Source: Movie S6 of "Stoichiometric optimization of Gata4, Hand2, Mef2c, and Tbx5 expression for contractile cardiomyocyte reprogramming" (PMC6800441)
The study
The authors use retroviruses to express the cardiac transcription factors Gata4 (G), Hand2 (H), Mef2c (M) and Tbx5 (T) in mouse embryonic fibroblasts, to turn them into cardiomyocyte-like cells. They compare single vectors carrying several factors in different orders with a mixture of separate viruses.

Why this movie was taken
It is one of six movies (S1-S6), one per transduction, used to look at calcium handling. This one is the mixture of four separate viruses, one per factor (G+H+M+T). Fibroblasts came from αMHC-Cre: Rosa26-GCaMP3 mice, in which activation of the cardiac αMHC promoter switches on the calcium indicator GCaMP3 (green, brighter when calcium rises). Live cells were viewed on an epifluorescence microscope at day 18 after transduction, in culture medium with Tgf-β inhibitors. Single panel, 40 frames; counting for this assay used a 20X objective. Frame interval and scale are not given.

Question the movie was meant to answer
Do GCaMP3-expressing cells show spontaneous changes in calcium signal over time, and if so, in which cells and with what pattern?

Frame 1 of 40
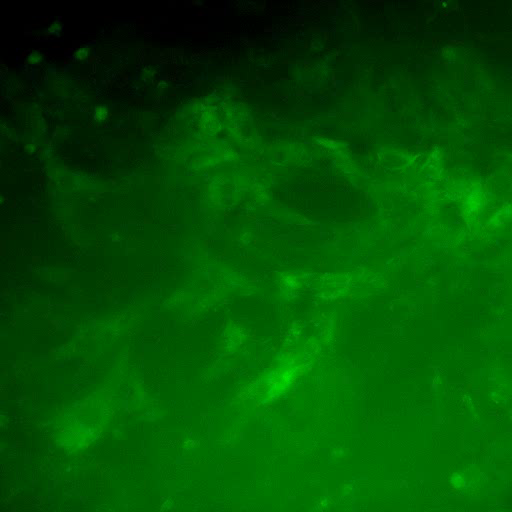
These are mouse embryonic fibroblasts 18 days into being pushed toward a cardiomyocyte fate by Gata4, Hand2, Mef2c and Tbx5. Because each factor came on its own virus, neighbouring cells probably carry different combinations and doses, so they should differ in how far they have converted. A cell that activates the αMHC promoter makes Cre, which permanently switches on GCaMP3. The reporter therefore marks cells that have activated this cardiac promoter at some point, but does not show that they can handle calcium like heart cells.

In working cardiomyocytes, depolarization opens L-type calcium channels, the entering calcium triggers release from the sarcoplasmic reticulum through ryanodine receptors, and SERCA and the sodium-calcium exchanger then clear it. Spontaneous, repeated rises and falls in GCaMP3 would suggest that some of this machinery has been built.

At this moment, GCaMP3-positive cells form a loose, uneven layer of spread and elongated cells, a few much brighter than their neighbours and some with fibrous texture. Small round bodies are probably rounded or dying cells. One frame cannot separate high calcium from high reporter expression or overlapping cells, and out-of-focus haze hides dim cells. This is a baseline: only change over time can reveal calcium activity.

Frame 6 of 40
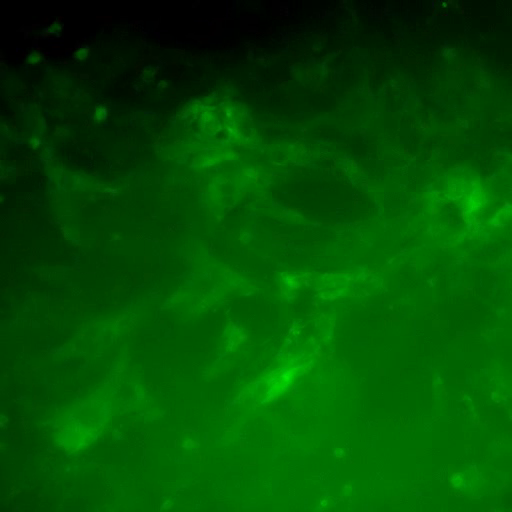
A few converted cells are now firing spontaneous calcium transients while most of the layer stays quiet. The elongated cell beside the dark cell-poor gap goes from dim to bright along its length within one frame, holds for about three, then falls to near background by frame 6. An abrupt rise and slower fall would fit release from internal stores followed by pumping by SERCA and the exchanger, but without a frame interval I cannot call it heart-like.

The fibrous cell and thin sliver next to it were already bright at frame 1 and fade over the same late frames. Their initial brightness was therefore at least partly raised calcium, not just high reporter expression. Shared decay but different onset hints at coupling, perhaps through gap junctions, though chance could explain it.

Meanwhile the rounded cluster across the gap brightens over frames 3 and 4, partly relaxing by frame 6, and cells near the far edge brighten slightly at frame 6. Faint crescents of raised signal, about a tenth above their surroundings, also appear for a frame or two around frames 3 and 4 in dim parts of the layer far from the gap, probably brief rises in low-reporter cells. Steady GCaMP3 in the large bright cells argues against a focus shift, and shows that αMHC activation alone does not guarantee calcium cycling.

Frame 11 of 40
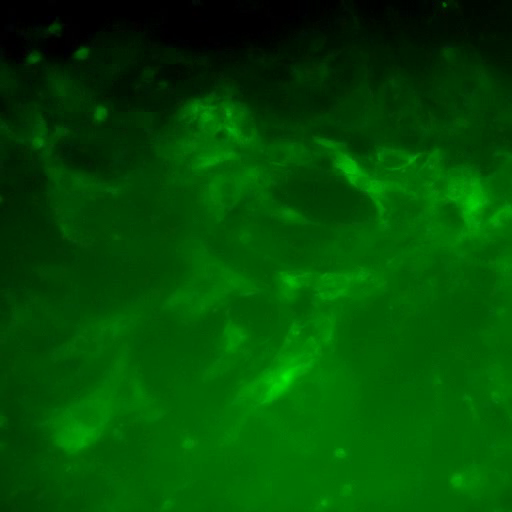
The active cells repeat their calcium transients, and the order of firing looks the same as before. The fibrous cell and thin sliver, both dim from frame 6 to 8, light up together at frame 9. The elongated cell beside the gap has then made only about a quarter of its rise, and reaches full brightness along its length at frame 10. In the first round, too, the fibrous cell and sliver were bright before the elongated cell. This repeated lag strengthens the case for coupling, probably depolarization or calcium passing through gap junctions, although a shared trigger remains possible.

The neighbours keep different timing. A compact cell near the far-edge group flashes at frames 8 and 9 and is quiet by frame 10. The far-edge cells rise slightly at frame 8, rest at 9 and 10, and brighten again at frame 11. In that same frame a dim sheet on the opposite side of the field, beyond the rounded cluster, also brightens, while the dark gap does not, so this is not a lamp change. Besides local oscillators, then, there may be a wider set of weakly reporting cells that can rise together, though one coincidence cannot show it. Mixed viruses probably left cells unequally converted. The large bright cells show no clear transient.

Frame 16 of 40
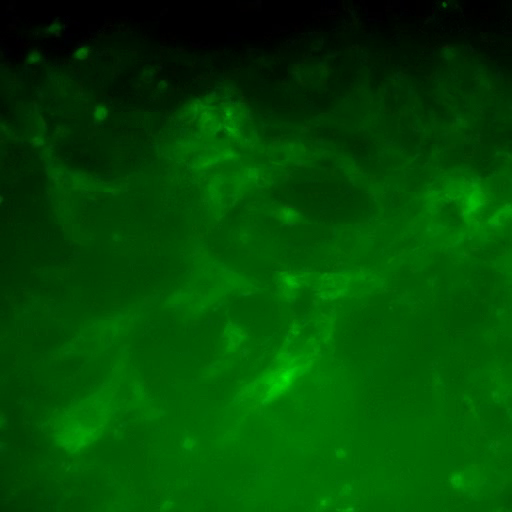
The active group ends its second round of calcium transients and goes quiet. The elongated cell beside the gap stays bright for about three frames, as in the first round. It then drops sharply between frames 12 and 13, leaving only a faint residue in its body, while the fibrous cell and sliver go dark in the same step. Different onsets but a shared end, now seen twice, fit electrically coupled cells that repolarize together as calcium is pumped away, though a common trigger is still possible. The steep drop weakens my earlier "slower fall" reading: this looks more like a plateau followed by quick clearance.

The group is still silent at frame 16, already a slightly longer rest for the fibrous cell than between the first two rounds, so its rhythm may be irregular. As the group goes dark at frame 13, the far-edge cells flash with their gap-facing neighbours and fall back over the next frame or two. The dim sheet across the field flashes in the same frame, as it did at frame 11. That second coincidence suggests a separate, widely spread set of cells sharing a brief calcium signal, out of step with the active group. Another cell at the field margin rises and falls slowly over frames 11 to 16, and the small tapered cell across the gap brightens gradually, probably through slower calcium elevation with no clear transient.

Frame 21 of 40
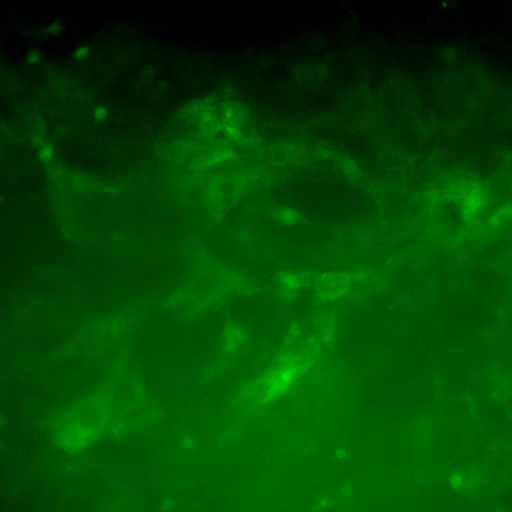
The active group fires a third time, with its cells almost in step. The elongated cell beside the gap and its fibrous neighbour are quiet through frame 17, and both are bright at frame 18. The fibrous cell is already at its peak then, while the elongated cell has made about three quarters of its rise. The fibrous cell therefore probably still leads, by less than one frame, and the apparent lag may depend on where a frame falls within the rise. The elongated cell's onsets are now roughly eight frames apart, so its rhythm is steadier than I suggested when I called the group irregular.

The decays differ. The fibrous cell peaks at once and fades through frames 19 and 20, while the elongated cell holds its plateau until frame 20 and drops by frame 21, leaving a residue in its body. Coupled cells can share a trigger yet clear calcium at their own pace, probably because they have unequal SERCA or exchanger.

At frame 19 the far-edge cells, the bar-shaped bright cluster and the dim sheet across the field flash weakly together, a third shared event and one frame after the group fires. The small tapered cell stays raised without a clear transient. Far from the group, a small cell body at the edge of that dim sheet brightens gradually to frame 21, and faint crescents return at frames 20 and 21 near where they appeared at frames 3 and 4.

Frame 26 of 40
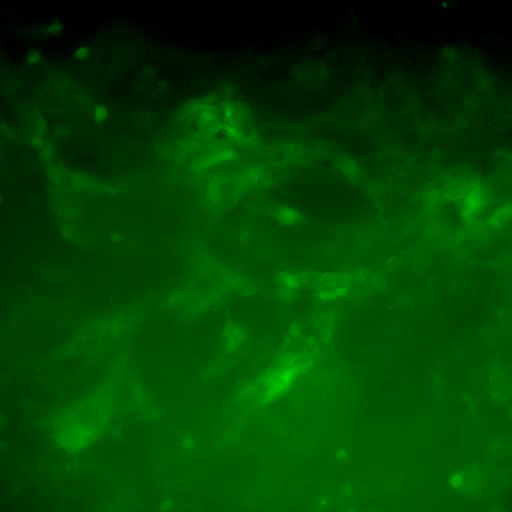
The active group fires a fourth time, sooner than expected. Its cells are quiet at frame 22, and the elongated cell, its fibrous neighbour and the process curving around the gap are all bright at frame 23. Onset comes only about five frames after the last, so my eight-frame rhythm was not steady. The fibrous cell is at its peak at frame 23, when the elongated cell is only about halfway up, so the fibrous cell again leads by less than a frame. The elongated cell is full at frames 24 and 25 and drops sharply by 26, while the fibrous cell fades from its peak. Variable timing with a repeatable response suggests that the trigger is irregular, perhaps because spontaneous depolarization or store refilling is unstable, while each cell's channels and pumps shape its transient. A small, consistent lag strengthens the case for spread between coupled cells, though a common trigger with different delays remains possible.

A short bar-shaped cell on the gap's rim, toward the rounded cluster, flashes for frame 23 only, in step with the group's start. Elsewhere, the distant small cell body dims from frame 22 and is near its earlier level by 25, completing a slower, separate rise and fall. In the bright cluster on the other side of the gap, one compact, block-shaped cell brightens at frame 25 and is already fading at 26, apparently on its own timing.

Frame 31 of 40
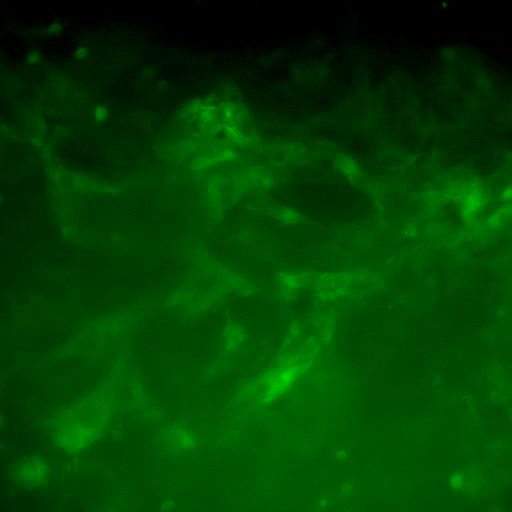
The active group fires a fifth time, starting five to six frames after the fourth. At frame 28 the fibrous cell and sliver are already about halfway up, while the elongated cell is still near rest. By frame 29 the elongated cell and the process around the gap are bright too. The fibrous cell's lead is again visible, as expected if a short, fairly constant delay is sampled at different moments. The elongated cell is high at frames 29 and 30 and is caught halfway down at 31, when the fibrous cell and process have lost most of their rise.

Frame 28 also brings the widest calcium event so far. A cell at the base of the rounded cluster nearly doubles its signal, and the bar-shaped cells, a rim cell, the far-edge cells and the dim sheet across the field all flash, then drop at 29. The far-edge cells and sheet flash again, more weakly, at 30. The dark gap does not brighten and the large bright cells change by about 5%, so a lamp or exposure jump does not explain it. Widely spread cells therefore share brief signals, perhaps through coupling or a shared stimulus, and this one coincides with the fibrous cell's onset.

The block-shaped cell is back to its earlier level by frame 27. A cell at the field's far edge flashes strongly at 30 and 31. Far away, a patch appears faintly at 27, moves toward a small round body by 31 and shrinks, as another patch appears. The first could be a calcium wave crossing one dim cell, though a drifting cell could look similar.

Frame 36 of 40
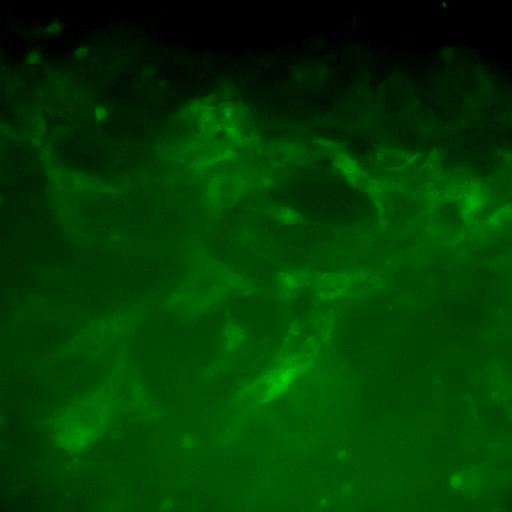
The active group fires a sixth time, and the staggered start is clear again. The elongated cell loses its last residue by frame 32 and stays dark through 33. The fibrous cell and sliver light up at frame 34, when the elongated cell is only faint; it and the process around the gap are bright at 35 and still raised at 36. The fibrous cell has now been ahead in every round, by one frame or less, so it or something just upstream of it probably starts each round.

One frame before the group, at 33, a short bar-shaped cell on the gap's rim, toward the rounded cluster, flashes and is gone by 34. Rim cells also flashed at 23 and 28, each time at or just before the elongated cell's rise, though not in the first three rounds. An upstream trigger is possible for these rounds but cannot be required, and I cannot tell whether it is always the same cell.

At frame 34 the dim sheet across the field and the bar-shaped cells flash together, as at 28, again as the fibrous cell starts; the far-edge cells rise a little at 34 and 35. Earlier shared flashes fell in the middle or at the end of a group transient, so the two rhythms are not locked. The compact cell near the far-edge group, faintly raised at the start, goes quiet by frame 33. Both distant patches collapse between 31 and 32, so the second lasted only about one frame.

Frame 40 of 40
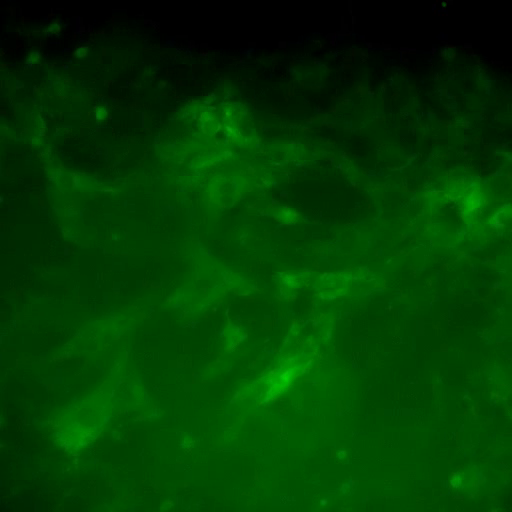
The active group ends its sixth calcium transient and rests through the last frame. The elongated cell holds its plateau through frame 37, about three frames again, then drops by 38 to a residue in its body that fades over the next two. The fibrous cell and process go dark in the same step, again fitting cells that repolarize together.

The upstream-trigger idea is now weaker: a cell at the base of the rounded cluster flashes at frame 37, mid-plateau, without its neighbours, and the bar-shaped rim cell flashes at 39 without the group following at 40. These cells probably fire on their own, though the group could still be refractory.

At frame 39 the far-edge cells, their gap-facing neighbours and the dim sheet across the field flash together once more, with the group at rest, and are already falling at 40. The large bright cells have no clear transient and only dim slowly, by about a tenth, probably from bleaching. Spontaneous calcium cycling thus takes two main forms in a minority of the layer: plateaus in one tightly synchronized group, and brief, weak, shared flashes in a scattered set of dimmer cells. Both are irregular, as expected from incomplete, uneven conversion; contraction and sarcomeres remain untested here.

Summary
Gata4, Hand2, Mef2c and Tbx5, delivered on separate viruses, have pushed some fibroblasts to activate αMHC-Cre and so express GCaMP3. Only a minority show calcium cycling. Beside the cell-poor gap, a fibrous cell, an elongated neighbour and a curved process fire six rounds. The elongated cell rises at about frames 2, 10, 18, 23, 29 and 35, five to eight frames apart. Its calcium rises abruptly, stays high for two to three frames and drops quickly, with the last fall by frame 38. In other fibroblast-derived cardiomyocytes made with these factors plus microRNAs and a TGF-β pathway inhibitor, nifedipine made calcium transients less frequent, so L-type channels took part [PMC4579788]. This movie does not identify the molecules.

A second, dimmer population behaves differently. The far-edge cells and a dim sheet on the opposite side of the field flash together, mostly for one frame, at frames 11, 13, 19, 28, 30 and 39, and the sheet flashes with the bar-shaped cells at 34. Single cells also flash on their own schedule. The small tapered cell across the gap brightens from frame 9 to about 15 and stays raised. The large bright cells show no clear transient. Separate viruses probably left neighbours with different factor doses, which would explain this mixture.

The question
Yes, some GCaMP3-positive cells show spontaneous calcium changes, most strongly the elongated and fibrous cells beside the gap. Frame 11 shows the elongated cell high, frames 16 and 40 show it at rest, and frame 31 catches it halfway down. Rounds repeat irregularly and are locally synchronized, while weaker one-frame flashes are shared across much wider distances. The brightest reporter-positive cells have no clear transient, so αMHC activation does not predict cycling.

The movie answers clearly whether transients occur and where, but only partly what their pattern is. Without a frame interval, rate and kinetics are unknown, and one-frame flashes are undersampled. It cannot show contraction or compare vectors.

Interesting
First, the fibrous cell is ahead of the elongated cell in all six rounds, by one frame or less. When it is at its peak in rounds two, three and four, the elongated cell has made about 25, 75 and 55% of its rise. A single short delay sampled at different moments could explain this, through gap-junction coupling or a shared trigger. Connexin-43 has been seen between induced cardiomyocytes in other work [PMC4579788]. I am confident of the order, less of coupling. Faster imaging with carbenoxolone, dye transfer and connexin-43 staining would test it.

Second, cells on opposite sides of the field flash in the same frames while the dark gap stays flat, so lamp flicker is unlikely. These flashes coincide with the fibrous cell's onset at frames 28 and 34 but not at 11, 13, 19 or 39, so they do not simply drive the group. They could spread through a coupled low-reporter layer or answer a shared mechanical or chemical stimulus. Confidence is high for the coincidence and low for the cause; faster wide-field imaging, a gap-junction blocker and an ATP-receptor blocker would help.

Third, the elongated cell's body keeps about a fifth to a quarter of its own rise when its process has lost nearly all of its own, as at frames 21, 26 and 38. More reporter in a thicker body would not alone explain this, so calcium may clear more slowly there, because of uneven SERCA or exchanger or a smaller surface-to-volume ratio. Confidence is moderate; confocal line scans, a ratiometric indicator and thapsigargin would help.

